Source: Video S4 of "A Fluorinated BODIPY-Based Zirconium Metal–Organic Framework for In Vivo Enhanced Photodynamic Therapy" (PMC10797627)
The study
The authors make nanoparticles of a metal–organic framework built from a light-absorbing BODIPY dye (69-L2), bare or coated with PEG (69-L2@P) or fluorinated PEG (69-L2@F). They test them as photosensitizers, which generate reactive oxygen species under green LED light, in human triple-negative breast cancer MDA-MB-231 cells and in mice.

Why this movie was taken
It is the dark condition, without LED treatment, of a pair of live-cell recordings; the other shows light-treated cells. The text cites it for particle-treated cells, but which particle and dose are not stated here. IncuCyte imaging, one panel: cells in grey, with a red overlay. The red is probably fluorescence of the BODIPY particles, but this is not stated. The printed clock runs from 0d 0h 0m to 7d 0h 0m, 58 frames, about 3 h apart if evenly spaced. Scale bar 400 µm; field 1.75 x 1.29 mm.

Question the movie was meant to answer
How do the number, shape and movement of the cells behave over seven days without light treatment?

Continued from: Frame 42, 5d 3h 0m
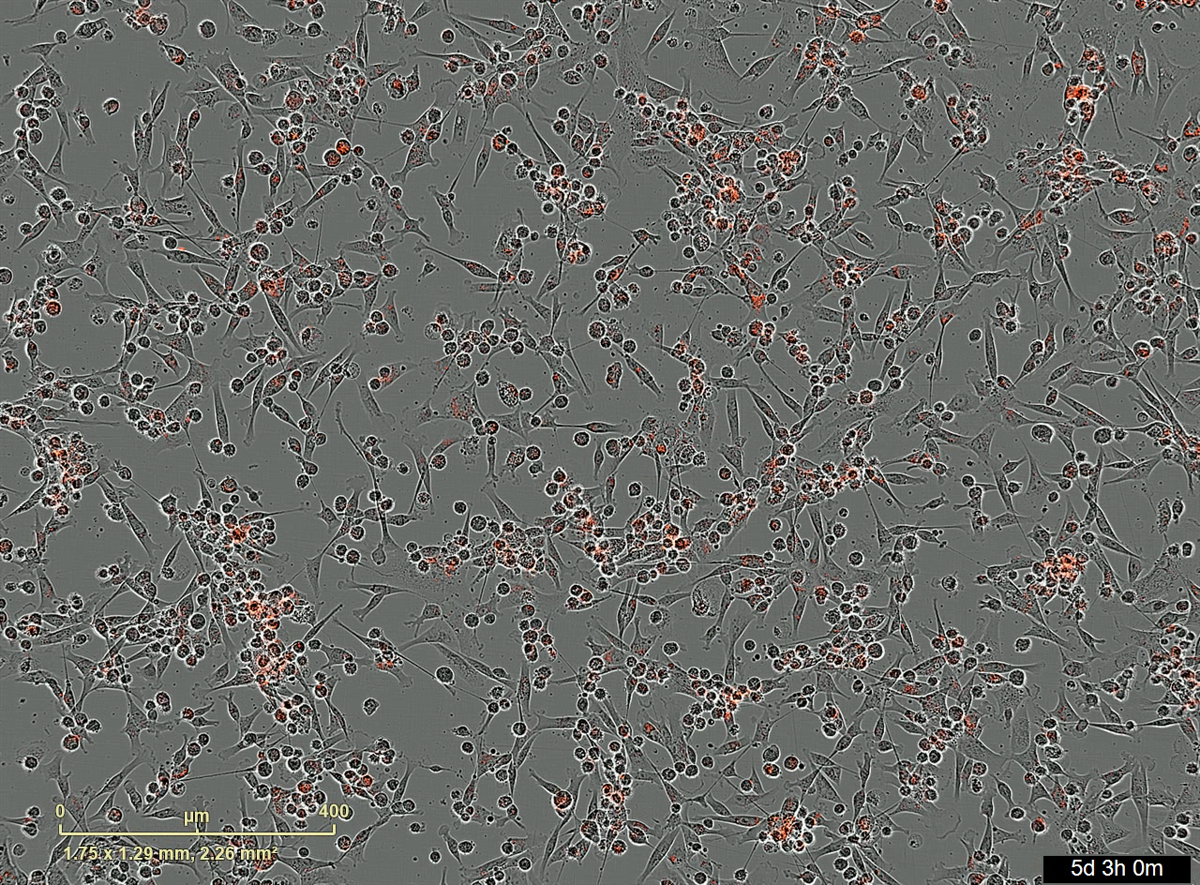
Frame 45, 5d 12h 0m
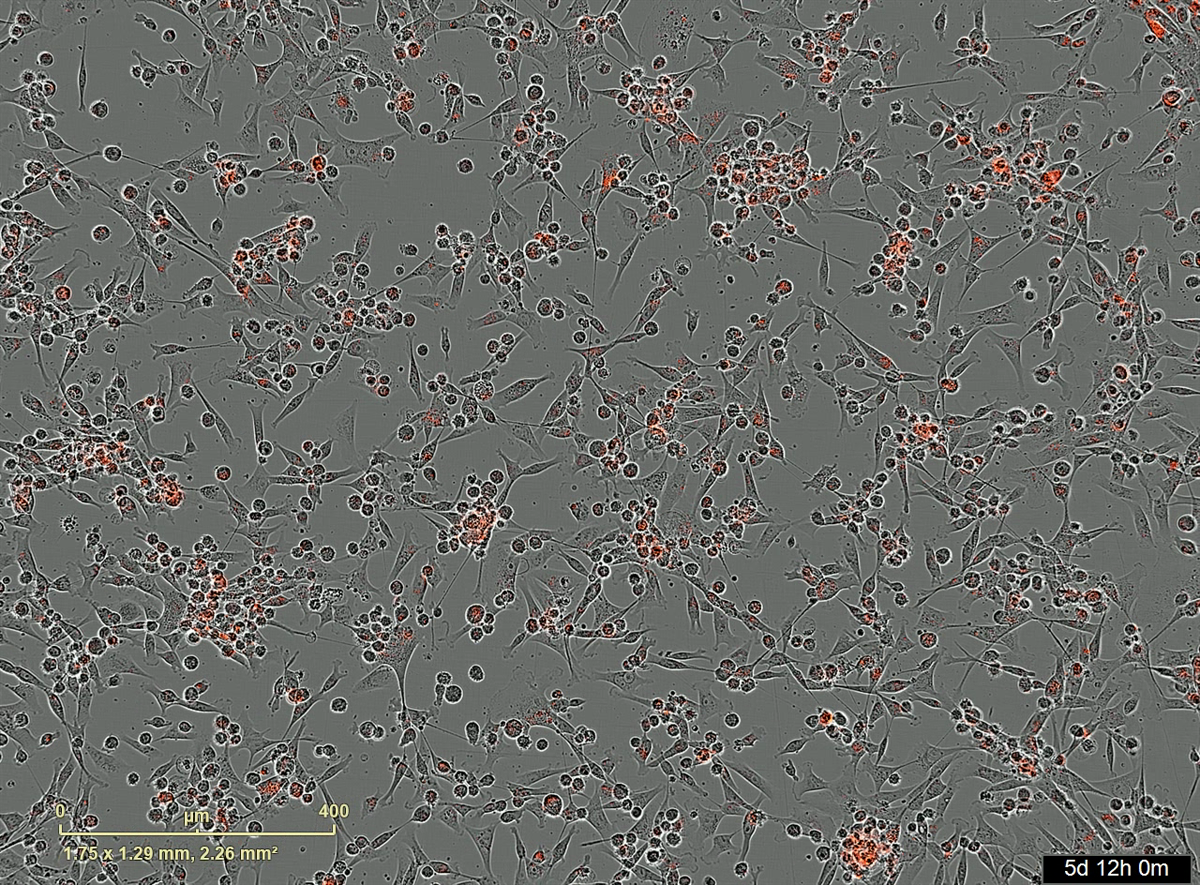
The round cells are regathering into compact mounds, while spindle cells keep crawling between them at 132 h in the dark. The upper marked cluster, a broken chain at 5d 3h, tightens by 5d 6h, trails round cells downward at 5d 9h, then becomes a broad mound about 150 µm wide, all in nearly the same place. Opposing pulls from the attached spindle cells may hold it there. The lower-left column also broadens, drifting only about 60 µm, so some clusters outlast the quick reversals seen earlier even though their members rearrange.

The loose central band breaks into separate clusters, including a rosette around a marked core with spindle cells at its edge, so the band was temporary. A flat, granule-rich cell probably travels over 200 µm by 5d 9h, again suggesting that a high label load does not itself stop migration.

Clustering reopens bare substrate without a clear change in number. Round cells remain abundant, so weak net growth still looks likely, with no evident wave of death.

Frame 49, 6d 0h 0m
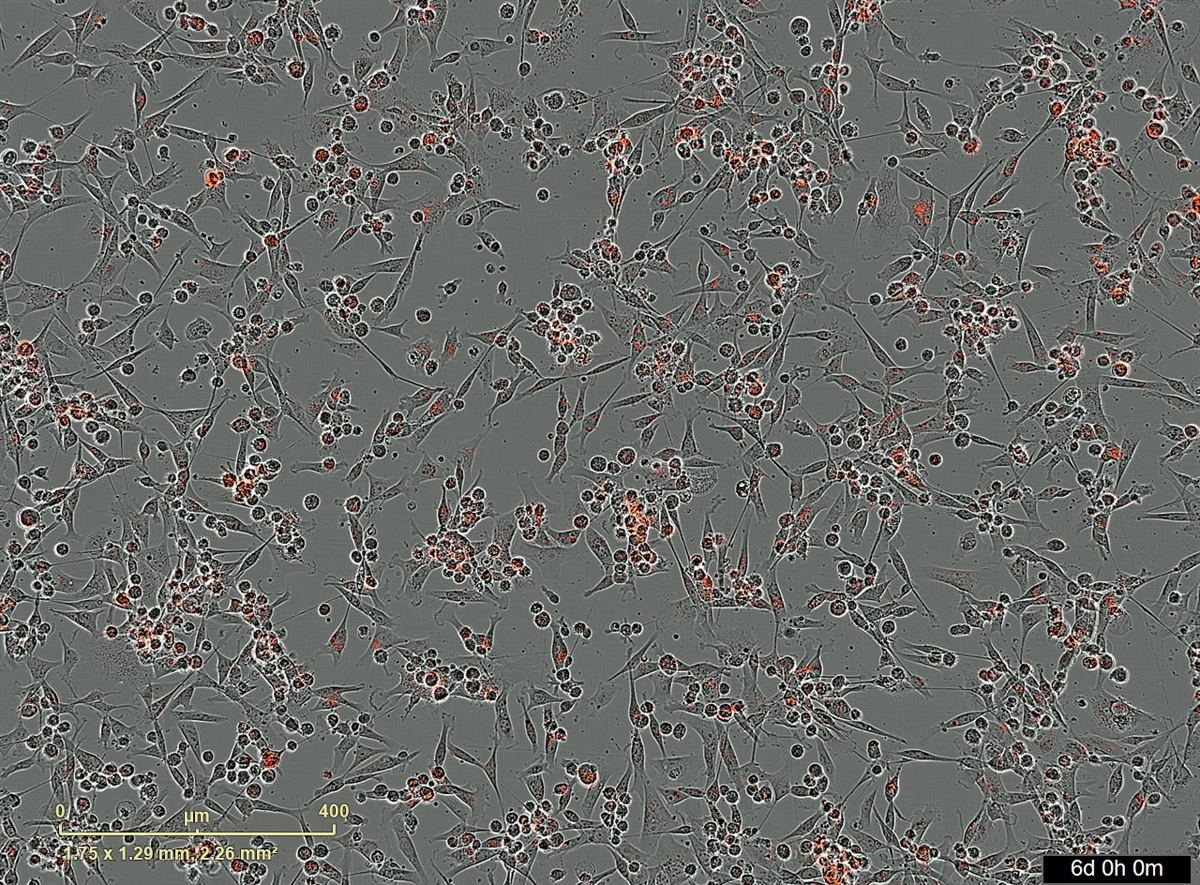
The long-lived mounds are losing cohesion while spindle cells keep crawling at 144 h in the dark. The upper mound stays in nearly the same place but sheds a tail of round cells from 5d 15h, and by 6d 0h its members are spread into a looser band. The lower-left group loosens too, whereas the marked cluster at the lower edge barely moves. Cell-cell contacts are therefore probably weak everywhere, with each cluster's fate set by the traction of attached spindle cells.

A heavily marked cell, probably the same one throughout, turns from triangular to spindle-shaped and back to flat while covering roughly 300 µm from 5d 15h. Two very large, pale, granular cells near it drift only about 50 µm. Heavy label thus does not prevent polarity changes or migration, while enlargement, perhaps from failed division or senescence, goes with slower movement.

By eye, number has not clearly changed; round cells remain abundant and no wave of death appears.

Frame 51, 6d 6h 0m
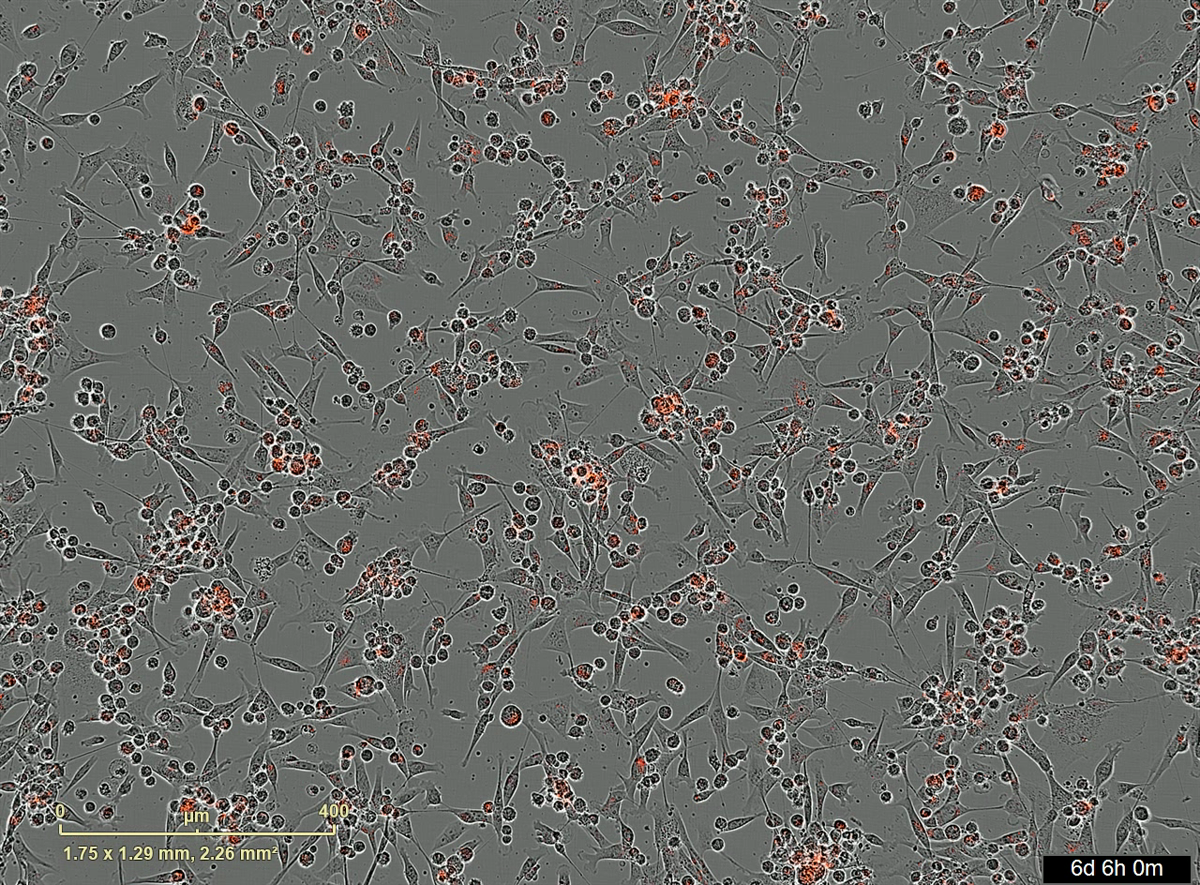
The cells keep breaking up and rebuilding their aggregates at 150 h in the dark, so weak contacts and traction still work, with no new growth phase. The dispersing upper mound breaks into smaller groups, but the loosened lower-left cells regather by 6d 6h into two compact mounds. Loss of cohesion at 6d 0h was therefore not a lasting, population-wide decline. Right of centre, one group tightens around a marked core at 6d 3h and loosens again 3 h later. The central marked cluster drifts roughly 60 µm relative to the substrate, about twice as far as the lower-edge cluster, again suggesting local pulling by attached cells.

A large pale cell broadens by 6d 3h, then narrows and shifts roughly 90 µm by 6d 6h, so enlarged cells are not always as slow as the last note suggested. The heavily marked flat cell beside it can no longer be identified with confidence: a granular flat patch about 50 µm away at 6d 3h and a marked, rounded cell against the pale cell at 6d 6h could both be it.

Number is not rising, and countable bodies may be slightly fewer than on day 5, although stacking hides some. Spindle and round cells coexist, without evident mass death.

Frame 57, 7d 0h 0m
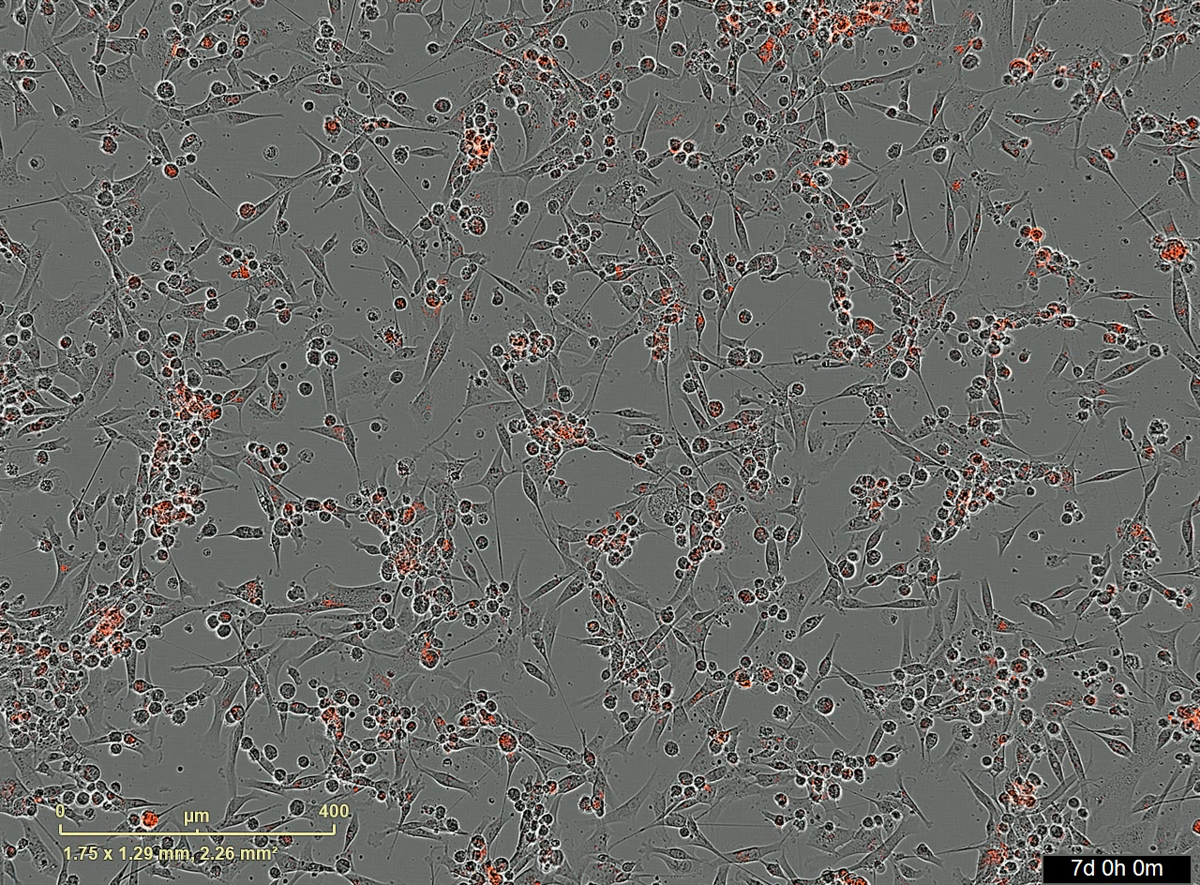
At 168 h in the dark, the MDA-MB-231 cells still attach, crawl and pull on one another, so the recording ends without a visible wave of death; in the paired light-treated recording the cells have been ballooned and frozen in place since the second day. The two lower-left mounds loosen by 6d 12h into groups that probably supply the diagonal chain seen at 6d 15h. A marked column follows at 6d 18h and persists to 7d 0h, about 250 µm long. Near the opposite edge, a compact marked group is drawn into a chain by 6d 15h, then breaks up. Another marked mass shifts roughly 100 µm by 6d 21h with thin processes and spindle cells attached, consistent with traction by its neighbours.

Countable cell bodies end only about a fifth above the start and slightly below the plateau of days 2 to 5; round cells are also somewhat fewer than on day 4, though stacking may hide some of both. Bare substrate remains. Granular signal persists, but at roughly half its first-day peak, whereas the immobile light-treated cells keep theirs. Imaging-related bleaching is therefore unlikely to be the main cause of the loss; release, dye breakdown, division or loss of loaded cells could be. Dark treatment looks compatible with survival and motility, but growth stalled by about day 2 on substrate only half covered. Particle burden, poor adhesion or culture conditions could explain that, and this movie alone cannot separate them.

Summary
MDA-MB-231 cells crawl singly on actin-driven protrusions and form weak, renewable contacts. Without light, a BODIPY framework should produce few reactive species, so any dark effect would have to come from carrying the particles. The cells first finish attaching: by 3 h many smooth, round cells have become angular or spindle-shaped. They keep exchanging neighbours throughout. The overlay signal, probably particles, begins on a few bodies, then spreads as fine granules over many cells between 12 and 18 h and peaks near 1d 0h, fitting endocytosis or transfer from clumps, though surface binding is not excluded. By about 3d 6h the labelled share of cell area has fallen to half that peak, and it then stays roughly level. Cell bodies become about a quarter more numerous by 1d 0h and about 1.4 times as numerous by 1d 18h, then stop increasing. Round cells grow more common to about 4d 12h, and from about 3d they gather into mounds and chains that shift, loosen and re-form within hours, probably pulled by attached spindle cells. At 7d, spindle and flat cells still share the field with clusters of round cells, and about half the substrate is bare. Slow division, or division offset by loss, could explain the weak expansion.

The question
Largely answered for movement, partly for shape and number. Neighbours rearrange so fully that successive frames do not match through seven days. In the paired light-treated recording, cells balloon by 1d 3h and stay frozen from about 1d 6h, so the dark cells clearly escape that injury. Shape stays mixed: spindle and branched cells persist, while round cells increase by more than half from 1d 12h to 4d 12h, then become somewhat fewer and more clustered (compare 0d 21h, 2d 9h, 5d 3h and 7d 0h). Number rises about 1.4-fold by 1d 18h, is level to about 5d, and may slip slightly afterwards; the counts are approximate because flat cells and stacked cells are easily missed. That is far below the growth expected from a doubling time of 30 to 42 h. No wave of detachment or lysis appears, yet without a viability marker some round cells could be dead or dying. The movie shows a motile population persisting in the dark; it cannot show that the particles are harmless, because dose is unstated and neither recording includes cells without particles.

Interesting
1. Round cells accumulate and pile up around marked cores, notably at 5d 3h and 7d 0h. They exceed what mitosis, about a tenth of the cycle (PMC4049640), would supply, and they do not look like the ballooned bodies of the light-treated recording. Heavily loaded cells or particle clumps may be sticky, or poorly attached cells may simply collect on others. The clustering is clear; the cause is uncertain. Particle-free cultures, viability and mitotic markers, and integrin imaging would separate these.

2. The living cells lose about half of their labelled area between 1d and 3d, while the immobile light-treated cells keep theirs, so imaging-related bleaching is unlikely to be the main cause. Net growth in that time is too small for dilution by it to explain the loss alone; exocytosis, dye breakdown, or turnover in which loaded cells die and others divide could add to it. Confidence is moderate, since the signal's identity is inferred, its intensity is uncalibrated, and dead cells may fluoresce differently. Lysosome co-staining, zirconium measurements in cells and medium, and a division-tracking dye would test it.

3. Very large, flat, pale cells with little visible signal appear, for example at 4d 9h and 6d 0h. They could be polyploid after failed division, or senescent. Their size is evident, but the cause is a guess and they may exist in untreated cultures. DNA content, nuclear counts and senescence-associated β-galactosidase, compared with untreated cells, would tell.

